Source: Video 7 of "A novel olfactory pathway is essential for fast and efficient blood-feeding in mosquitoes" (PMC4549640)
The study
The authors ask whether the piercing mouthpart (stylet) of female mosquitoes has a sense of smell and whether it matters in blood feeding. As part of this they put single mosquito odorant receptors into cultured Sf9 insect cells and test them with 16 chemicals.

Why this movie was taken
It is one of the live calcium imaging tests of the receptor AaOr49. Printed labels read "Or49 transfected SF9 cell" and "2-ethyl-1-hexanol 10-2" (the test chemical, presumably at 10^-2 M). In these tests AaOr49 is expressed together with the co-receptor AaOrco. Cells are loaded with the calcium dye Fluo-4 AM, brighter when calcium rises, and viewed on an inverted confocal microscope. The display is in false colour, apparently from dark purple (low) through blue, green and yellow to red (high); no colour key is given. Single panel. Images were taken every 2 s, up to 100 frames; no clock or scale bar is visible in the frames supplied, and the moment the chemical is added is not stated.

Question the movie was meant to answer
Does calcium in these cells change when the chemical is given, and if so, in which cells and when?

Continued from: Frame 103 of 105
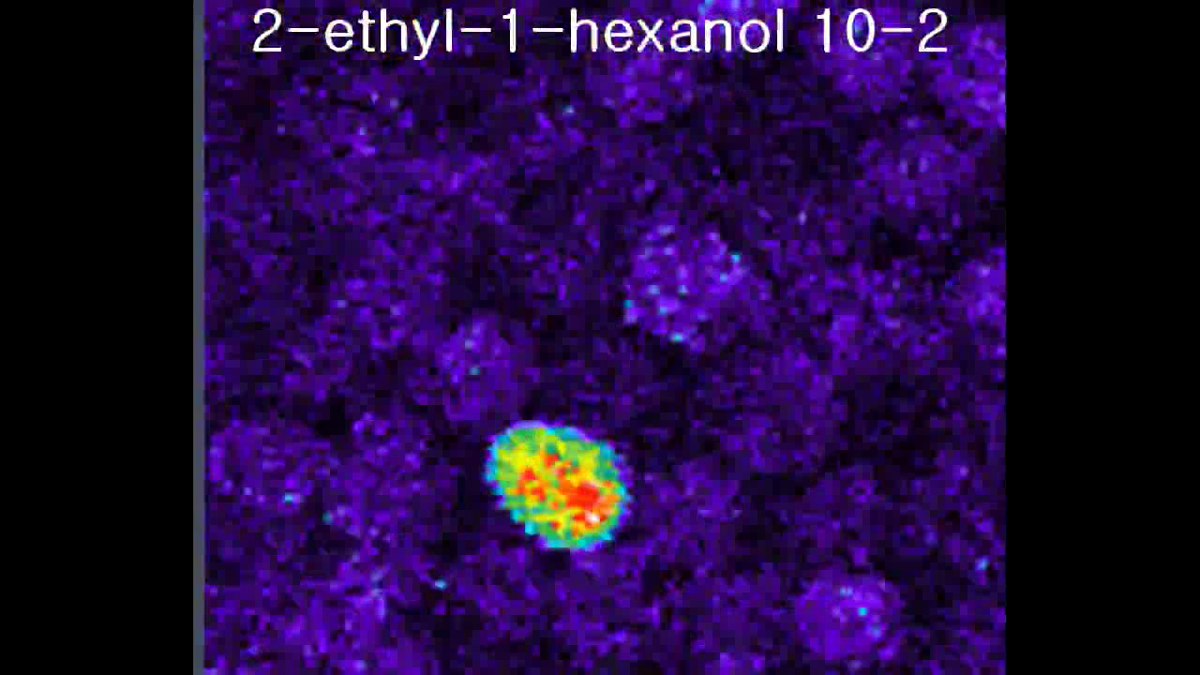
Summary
In other work, odorant receptors such as AaOr49 pair with AaOrco to form a cation channel. Odorant opens it, calcium enters, Fluo-4 brightens, and pumps and exchangers then restore rest. The movie holds 36 distinct images, each repeated for about three frames; if they are consecutive 2 s images it lasts about 70 s. Most Sf9 cells start with low signal and a few start brighter, steady through frame 19 (about 14 s). At frame 22 (about 16 s) nearly all cells shift together, probably as liquid was added. From frames 28 to 31 (about 20 to 22 s) the round central cell and the elongated cell brighten, while a bright cell at the field's edge loses its signal. The odorant label appears at frame 42 (about 28 to 30 s), during this rise, and the gaps between cells start to fill with weak signal. The central cell fades from about frame 50, is below its starting level by frame 61 (about 42 s) and is near its neighbours by frame 76 (about 52 s). The elongated cell stays high to the end, while most dim cells fade or lose their outlines.

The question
The movie answers this partly. Fluo-4 signal rises clearly above its own baseline in two cells, both already bright at rest (compare frames 1 and 19 with 46). The rise is sustained in the elongated cell and transient in the central one (76, 103); nearly all other visible cells show none, apart from one dim cell near the edge that becomes slightly clearer. The rise begins two or three images after the jolt and about four before the label. The label was added in editing, and in the companion AaOr49 test with benzyl alcohol a similar jolt coincides with the label and already bright cells rise from it, so the jolt is the better estimate of delivery. This pattern fits AaOr49/AaOrco channels opening in a few well-expressing cells. Without a stated delivery time, solvent control or cells lacking AaOr49, the movie cannot show that 2-ethyl-1-hexanol acted through AaOr49; membrane effects or focal change could contribute.

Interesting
First, the two cells that rose were already bright, and the same is seen in three companion tests of AaOr49 and AaOr8. In other cells, expressed Orco channels open spontaneously and raise resting calcium (PMC4147393), so brightness at rest may mark strong expressers; heavier dye loading is also plausible. Confidence is moderate. A tagged receptor, a ratiometric calcium dye and an Orco blocker would separate these.

Second, the central cell fell below its starting level, the edge cell dimmed within about three images while staying in place, and the gaps brightened as most dim cells faded. In the companion benzyl alcohol test the gaps brighten too and one cell blebs, whereas with AaOr8 and cyclohexanol the gaps stay dark. The alcohol may permeabilise membranes and release dye, or focus may have drifted; the fading is clear, its cause is not. A calcium-insensitive dye, a membrane-impermeant dead-cell dye, z-stacks and untransfected cells given a dose series would test this.

Third, the elongated cell's intense end stood out less as its body brightened, and its outline rounded up, from about 1.6 times as long as wide to about 1.35, with little change in area. The patch could be dye in an organelle or a lasting calcium difference; the rounding, without clear growth in the optical section, does not by itself suggest swelling and could reflect a weaker hold on its surroundings or a changed section. Confidence is low. Organelle markers, store depletion and three-dimensional volume imaging would help.

